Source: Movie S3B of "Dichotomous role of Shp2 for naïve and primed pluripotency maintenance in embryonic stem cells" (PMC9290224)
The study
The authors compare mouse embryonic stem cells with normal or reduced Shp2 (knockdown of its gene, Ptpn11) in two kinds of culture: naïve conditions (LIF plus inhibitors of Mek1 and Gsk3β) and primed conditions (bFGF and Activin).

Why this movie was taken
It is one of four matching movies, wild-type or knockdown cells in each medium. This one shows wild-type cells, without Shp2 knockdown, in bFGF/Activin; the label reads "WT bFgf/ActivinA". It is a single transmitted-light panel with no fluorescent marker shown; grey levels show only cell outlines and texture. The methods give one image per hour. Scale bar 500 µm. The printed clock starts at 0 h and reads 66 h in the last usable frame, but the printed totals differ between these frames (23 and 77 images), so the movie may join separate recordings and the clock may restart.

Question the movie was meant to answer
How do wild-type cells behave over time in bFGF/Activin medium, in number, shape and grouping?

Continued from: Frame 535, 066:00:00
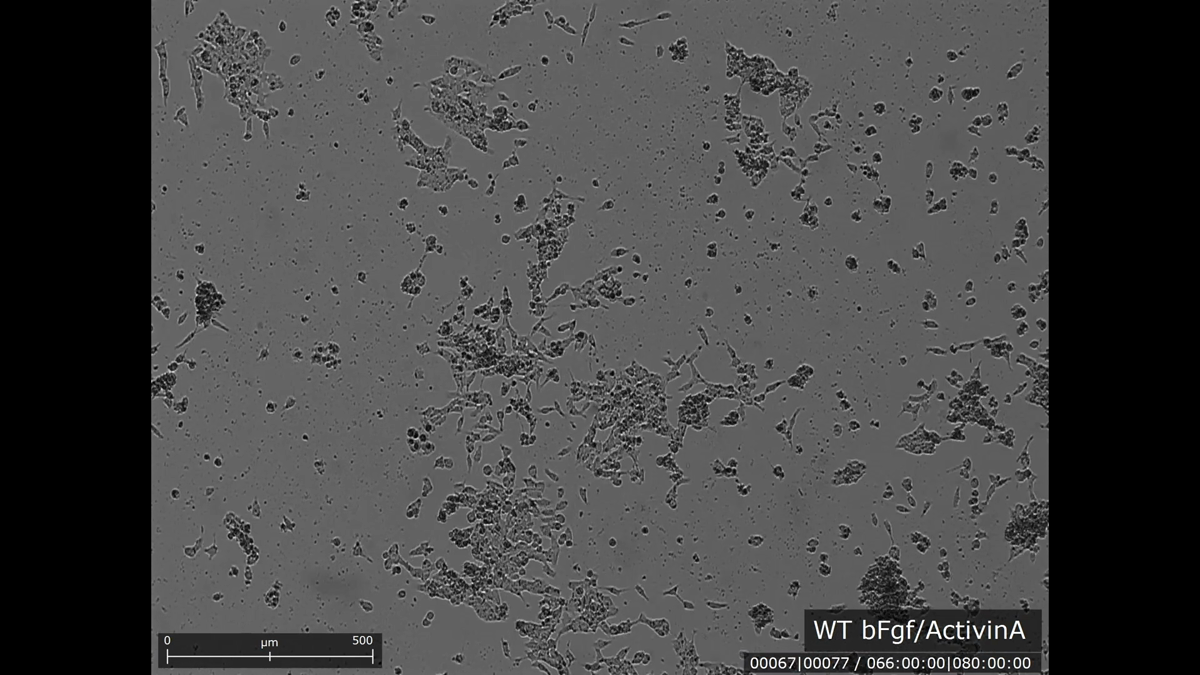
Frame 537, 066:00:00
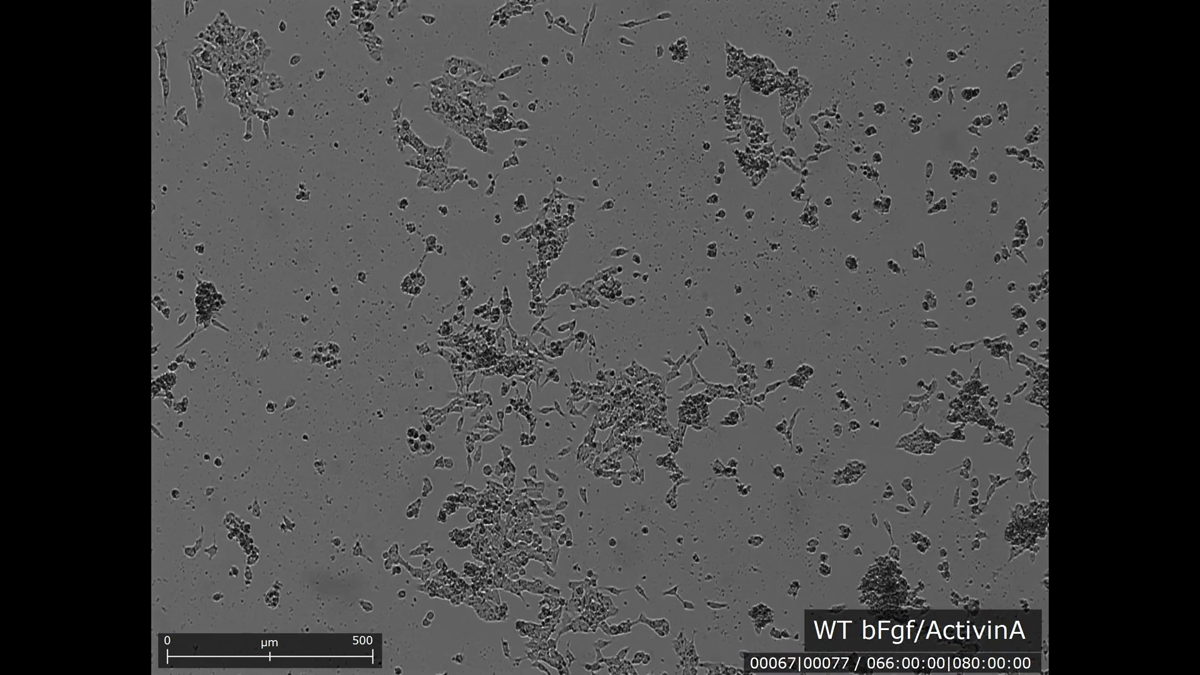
The cells show no change here, because this is the same 66 h image repeated: the clock has not advanced, and every colony, strand and rounded cluster is identical. The stillness therefore says nothing about whether crawling or division has slowed; hourly images up to 66 h showed contacts still being broken and re-formed.

As the last state available, it shows where these wild-type cells have arrived in bFGF/Activin. The sparse starting cells first grew into compact islands, probably mainly by division, and many of those islands later loosened into ragged sheets, chains and single spindle-shaped cells, while some compact clusters persist among them. That mixture fits weakened but not lost cadherin adhesion with active traction on the substrate. Erk and Smad2/3 signalling could drive it, but without markers or the matching knockdown movie, neither priming nor a role for Shp2 can be concluded.

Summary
Wild-type embryonic stem cells in bFGF/Activin, media signals known to favour priming through Erk and Smad2/3, first grew as anchored islands and later scattered. In the first recording (0–17 h), sparse single cells and small groups flattened, and transiently rounded cells suggested unsynchronised divisions whose daughters stayed together. After an unrecorded gap the clock restarted on the same islands. From 0 to 21 h they enlarged into separate, cohesive colonies; the largest widened from about 125 to 175–190 µm. From 24–30 h rim cells extended protrusions and spindle-shaped cells left some colonies. Scattering spread to the upper-right colony by 41 h; the largest began to open and lose cells at 42–46 h and loosened along its rim by 47–48 h. From 51 to 66 h, cells formed and broke chains and bridges while colonies opened, split, contracted and rejoined. The probable mechanism is substrate traction competing with weakened, but not lost, cadherin adhesion. Some compact clusters never scattered.

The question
The movie answers this well for grouping and shape, and partly for number. About thirty single cells or tiny groups at the first 0 h become multicellular colonies. On the second clock the cell-covered area rises from about 4% of the field at 0 h to 8–9% at 21 h, 12% at 30 h, about 25% at 53 h and 33–39% at 66 h. Division probably drives this, but flattening contributes, cells were not counted, loss is likely, and the gap prevents a full growth curve. Shape shifts from compact or polygonal towards pointed and spindle-like, unevenly between colonies. Grouping goes from isolated cells to cohesive islands (21 h), then loosened colonies with dispersed cells (53 h), then partly linked masses, chains and remaining clusters (60–66 h). The matching movies put this in context: wild-type cells in LIF plus inhibitors grow into large, smooth sheets, while knockdown cells in bFGF/Activin stay small clusters covering only about 4–5% at 66 h. That fits a need for Shp2 in both expansion and scattering here; in other work, bFGF-induced Erk activation is blunted in mouse embryonic stem cells lacking Shp2 (PMC2655646). Pluripotency state still cannot be judged without markers.

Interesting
First, several colonies loosened within one hour at 31 h and 56 h, as loose bodies were redistributed. The wild-type movie in LIF plus inhibitors and the knockdown movie in bFGF/Activin are also disturbed at these two clock hours, so the plate was probably handled, perhaps for medium changes. The large colonies in LIF plus inhibitors stay smooth through both, so disturbance alone does not loosen every colony; fresh growth factor or already weakened adhesion may matter. Mock medium changes, with and without bFGF/Activin or with a Mek inhibitor, alongside an Erk reporter, would separate them.

Second, escaped cells repeatedly re-formed chains, and colony bridges broke and reconnected (51–66 h). This suggests a partial, reversible epithelial–mesenchymal state. In other work, proline-treated mouse embryonic stem cells in a naïve-to-primed intermediate detach and re-establish contacts in this way, depending on Erk and Activin signalling, with E-cadherin moving reversibly off the membrane (PMC9323356). I am confident of the reversals, less so that the mechanism is shared. Live E-cadherin imaging with cell tracking, plus vimentin and N-cadherin staining, could test it.

Third, a small cluster below left of the largest colony stayed compact, without obvious growth, from 31 to 66 h while neighbours dispersed, looking much like the knockdown clusters. It may be quiescent, dying or resistant to the signals. Its persistence is clear, its state unknown. EdU, cleaved caspase-3, phospho-Erk and naïve/primed marker staining could distinguish these.

